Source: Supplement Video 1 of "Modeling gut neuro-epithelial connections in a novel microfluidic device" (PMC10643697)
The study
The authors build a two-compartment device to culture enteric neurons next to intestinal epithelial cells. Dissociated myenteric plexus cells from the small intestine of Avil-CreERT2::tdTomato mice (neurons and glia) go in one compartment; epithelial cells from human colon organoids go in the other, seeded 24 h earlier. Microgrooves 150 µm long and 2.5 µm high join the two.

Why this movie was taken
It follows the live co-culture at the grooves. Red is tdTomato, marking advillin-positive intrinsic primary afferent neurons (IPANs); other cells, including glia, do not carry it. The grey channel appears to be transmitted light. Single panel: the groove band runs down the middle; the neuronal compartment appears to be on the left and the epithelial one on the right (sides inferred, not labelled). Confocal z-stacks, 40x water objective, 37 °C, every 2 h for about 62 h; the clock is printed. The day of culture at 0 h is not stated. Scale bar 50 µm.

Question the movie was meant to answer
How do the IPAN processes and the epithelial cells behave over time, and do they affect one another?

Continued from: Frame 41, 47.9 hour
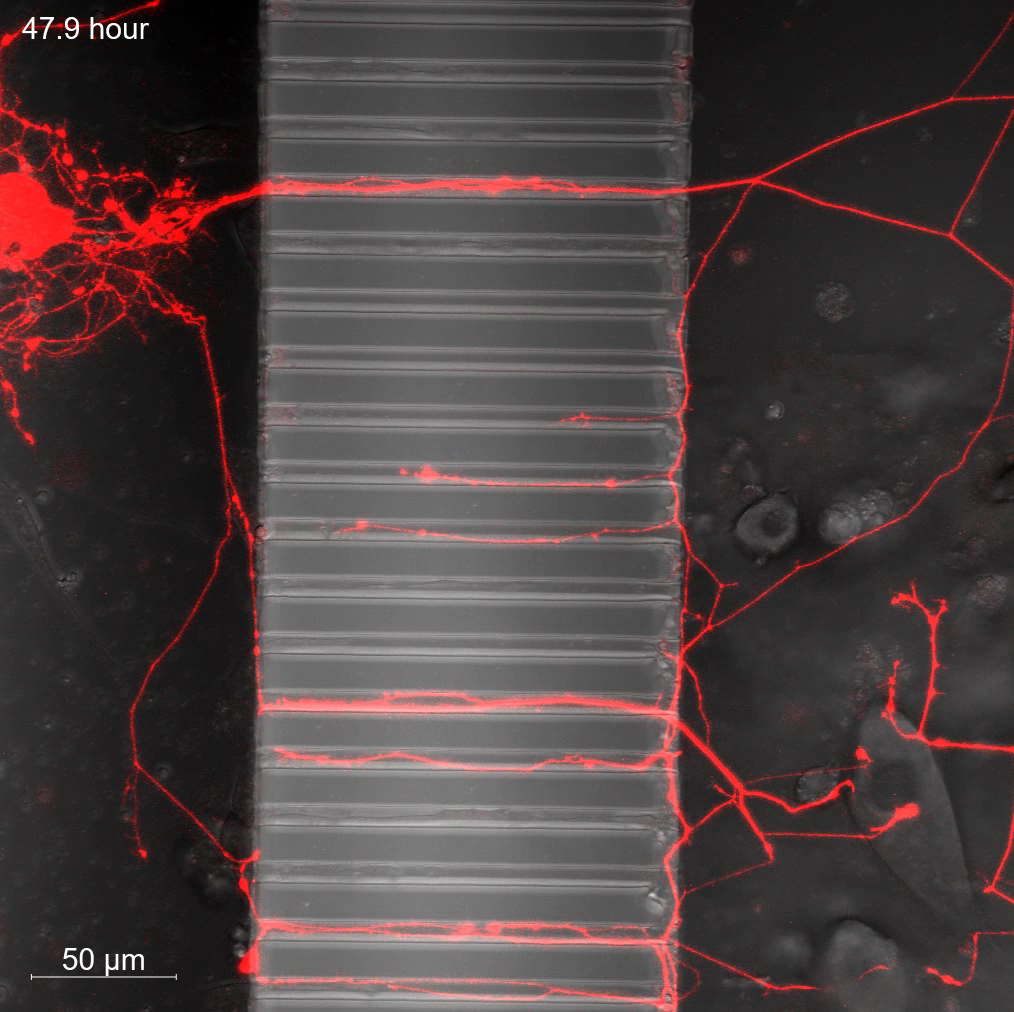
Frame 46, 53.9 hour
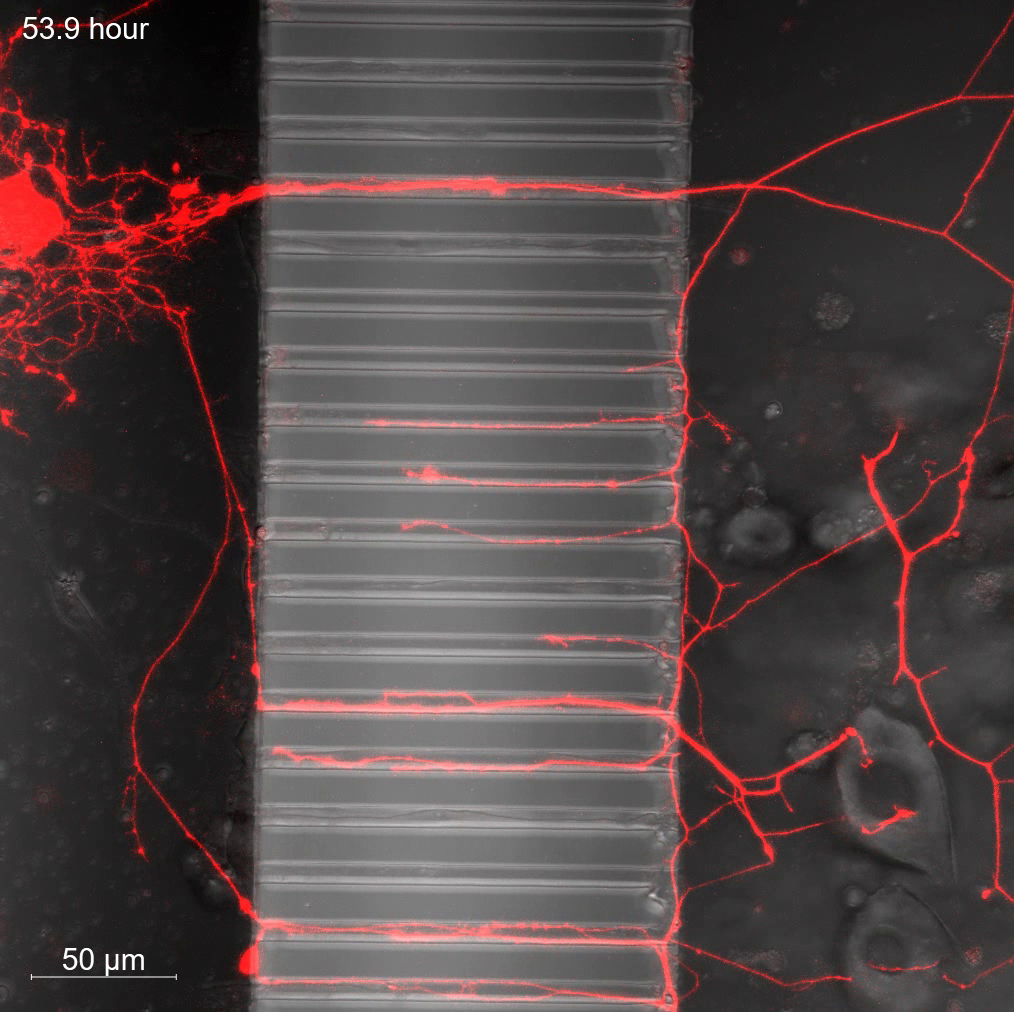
The IPANs are turning fresh invasion into a connected arbor while testing grooves through growth and withdrawal. The axon from the far edge advances about 48 µm by 49.9 h, crosses the older neurite and forks with broad growth cones. One then slims and slows; its sibling follows and meets the older arbor by 53.9 h, probably through neurite adhesion. The branch at the large, presumed epithelial cell disappears by 49.9 h, so that contact, if real, was transient.

The broken axon's upper limb, whose end already lay at that cell's margin, merges by 49.9 h with the older stalled branch whose bulb sits on the cell. It then straightens, so the neighbouring neurite probably stabilises it by adhesion; the lower limb thins. The cell shortens, but cause remains uncertain. The separate tdTomato segment persists on the lower cell, which now flattens.

One backward sprout gains about 90 µm by 51.9 h, then loses roughly 25 µm; another withdraws about 55 µm before partly regrowing. A new sprout enters an empty groove by 53.9 h. This dynamic instability suggests weak stabilising cues.

In the neuronal compartment, the lowest neurite pulls straight toward its groove, supporting tension. No epithelial sheet forms.

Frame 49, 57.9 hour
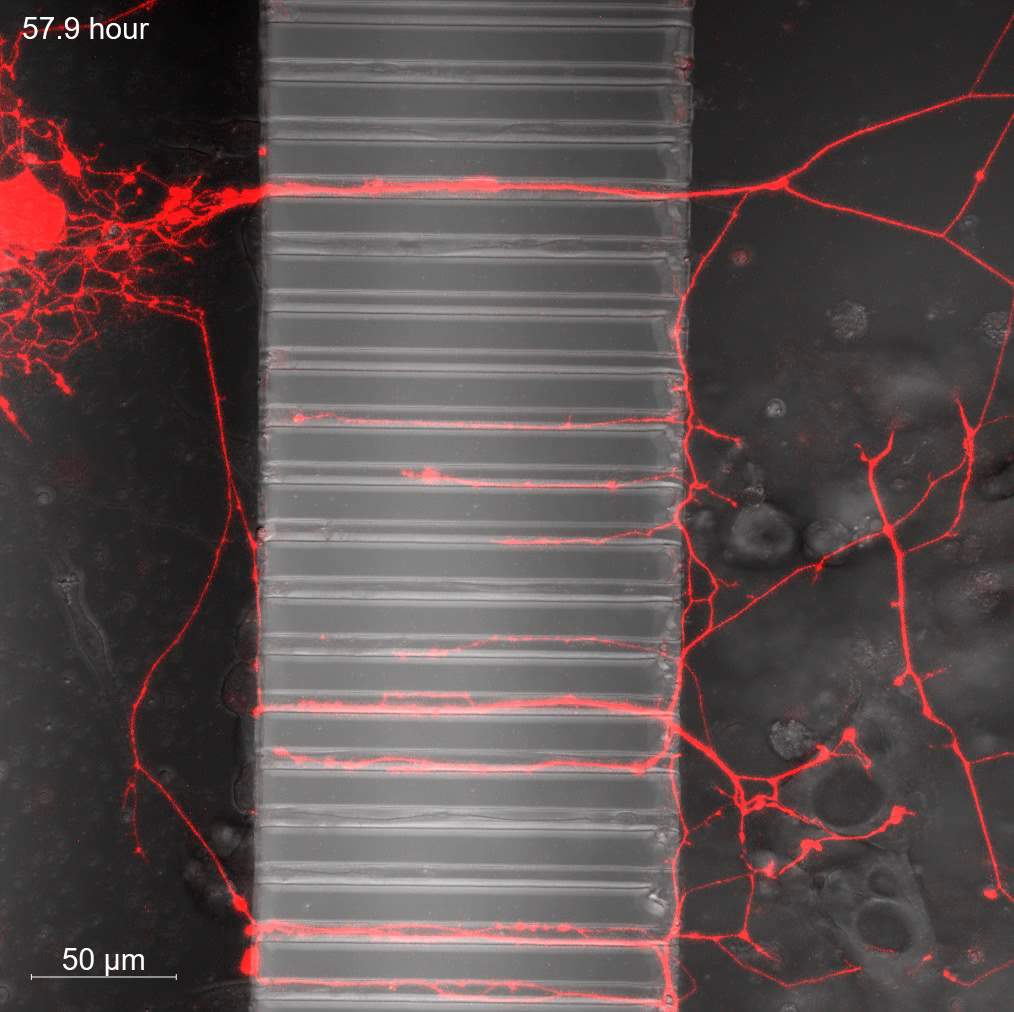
The IPANs are rebuilding the broken arbor around the large, presumed epithelial cell, which is itself spreading. By 55.9 h a thick process crosses the cell between its dark oval and its lower margin and reaches the isolated tdTomato segment. By 57.9 h the oval has shifted about 15 µm toward the grooves, while the neurite stays beside it with several swellings. That suggests renewed, perhaps adhesive contact, but not a synapse. A sibling branch extends downward and meets a new process from the lower grooves, closing another loop.

Between 55.9 and 57.9 h the two large cells flatten until their facing edges meet, and smaller ovals appear beside each main one. Neighbouring cells, division or vacuoles could explain these; no mitosis is visible. This is a small patch, not a sheet.

Backward sprouts behave independently: one gains about 20 µm by 55.9 h, then slows; another gains about 20 µm, then loses about 50 µm; a third advances about 50 µm overall, and a fourth is stalled. Shared confinement therefore cannot explain their fates; local adhesion or cytoskeletal stability probably differs.

The upper fork moves about 10 µm outward, leaving its wall-following branch behind, consistent with zippering. In the neuronal compartment, an unlabelled spindle cell re-extends to an IPAN neurite, which kinks at its tip at 55.9 h and smooths by 57.9 h, suggesting brief pulling.

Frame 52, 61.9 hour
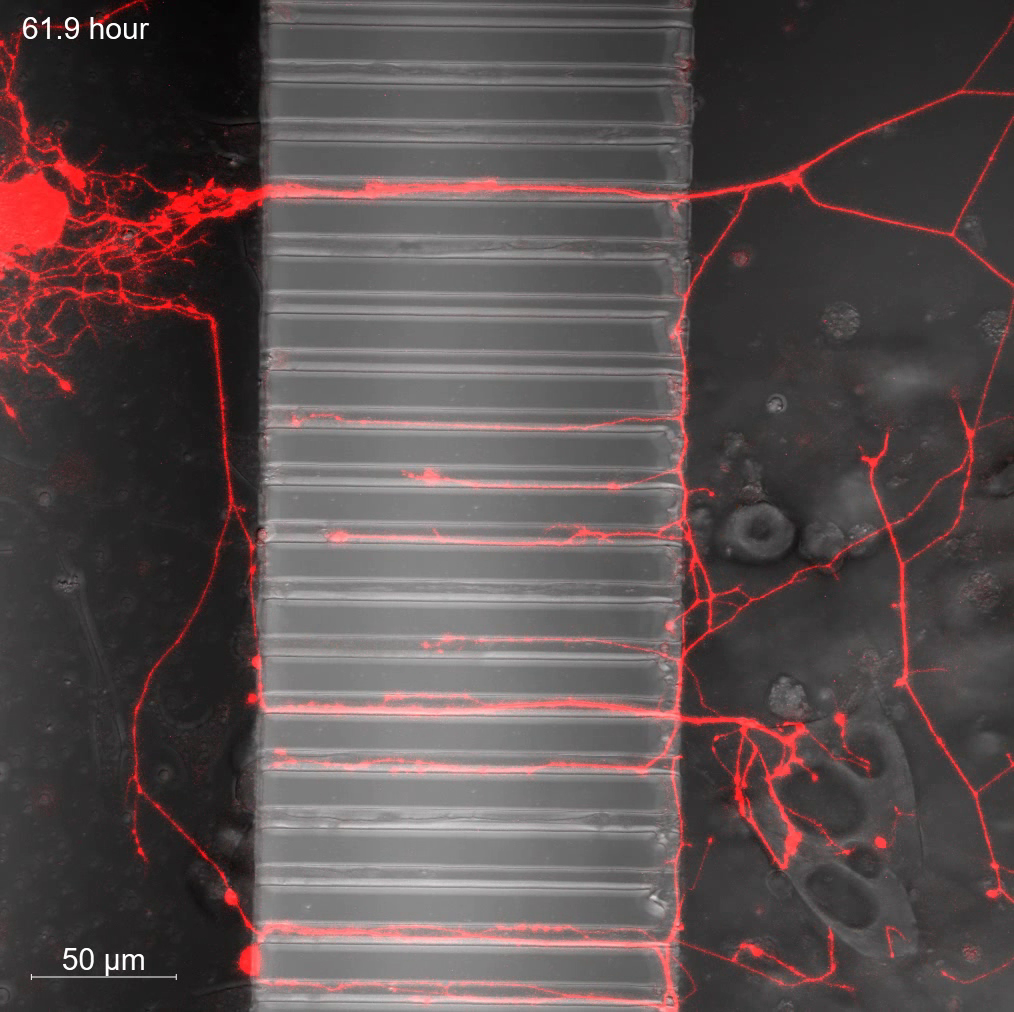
The IPANs lose part of the rebuilt arbor while the spreading, presumed epithelial cells keep the rest at their edge. By 59.9 h the process along the large cell's lower margin has broken or withdrawn, stranding a tdTomato bead on the cell, and the new loop to the lower grooves has opened, so that link was transient. Short tdTomato pieces also stay within the lower cell's outline; the cells may hold or have taken up neurite fragments, but the image cannot tell inside from above.

By 61.9 h the fork nearest the groove has shifted about 15 µm and the trunk has straightened, consistent with tension redistributing after detachment. Remaining branches thicken along the flattened cells' barrier-facing margin, suggesting adhesion or mechanical entanglement; neither synapse formation nor cause can be inferred. The largest oval is now about 25 µm wide, so vacuole swelling or extreme flattening of a nucleus are both possible. Several ovals suggest more than one cell, and still no sheet has formed.

One backward sprout gains about 37 µm by 59.9 h, then about 17 µm, while two neighbours remain stalled. Short wall-side probes withdraw. Overall, IPANs cross and touch or overlap epithelial-type cells, but reciprocal influence remains unproven without single-culture controls.

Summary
IPANs sense the gut lining through processes that leave ganglia and reach toward the mucosa. Here 2.5 µm-high grooves let tdTomato-labelled processes through while the main soma mass stays behind. The label follows advillin, which other work finds in enteric neurons generally (PMC6135988), so IPAN identity rests on the authors. At 0 h three grooves are occupied and one growth cone has emerged. By 6 h upper branches leave the field at about 28–37 µm/h, and one axon has turned back to the neuronal side. From 14 to 16 h a branch follows the exit wall and enters an empty groove backwards, then stalls by 18 h. Between 18 and 36 h neurites meet, thicken and straighten into a mesh, probably because adhesion zippers them together while tension straightens them.

From 36 h more sprouts enter grooves backwards, with mixed growth and withdrawal. Near a large, presumed epithelial cell an axon kinks by 38 h, its hairpin opens by 44 h and the last strand parts by 48 h. New axons from beyond the field join the arbor by 54 h; some links fail by 60 h. The presumed epithelial cells round, move and spread; two meet by 58 h, but no sheet forms.

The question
The movie answers partly. It clearly shows neuronal behaviour: crossing (0–10 h), branching and linking (21.9 and 35.9 h), then backward growth and repeated remodelling (53.9 and 61.9 h). Presumed epithelial behaviour is visible but less certain, because the cells are sparse and unlabelled, and an unlabelled, perhaps glial, process also enters a groove.

Mutual influence is not established. Neurites overlap or border the large cells at 53.9 and 61.9 h, and the kink at 37.9 h coincides with a cell moving over the axon, suggesting mechanical coupling. Many branches bypass cells or turn back along walls, so attraction looks weak, although there is little epithelium to attract them. No effect on epithelial cells can be assigned without single-culture controls, and synapses cannot be seen.

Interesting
1. Backward sprouts have separate fates in similar grooves: one stays stalled from 18 to 61.9 h while others grow or retract. Local adhesion or microtubule stability may differ. The behaviour is certain, the cause a guess. Test with uniform laminin coating, live microtubule imaging and neuron-only devices.

2. The large cell's movement coincides with axon kinking and breakage, a second neurite shows a gap with its end left on another cell from 43.9 h, and neurites later collect along the spread cells' margin. Motile cells may pull, break or snag axons. Confidence is moderate for coupling, low for causation. Test with an epithelial membrane reporter, fast z-stacks, force-sensing substrates and myosin inhibition.

3. The soma mass's visible edge shifts roughly 10–15 µm toward the grooves, mostly between 38 and 46 h, and a round tdTomato body about 9 µm wide enlarges at the lowest groove mouth. Axon tension may draw the cluster, and the body could be a blocked soma or a swollen axon. Confidence is low to moderate. Test by laser-cutting axons, with a live nuclear dye and calcium imaging.

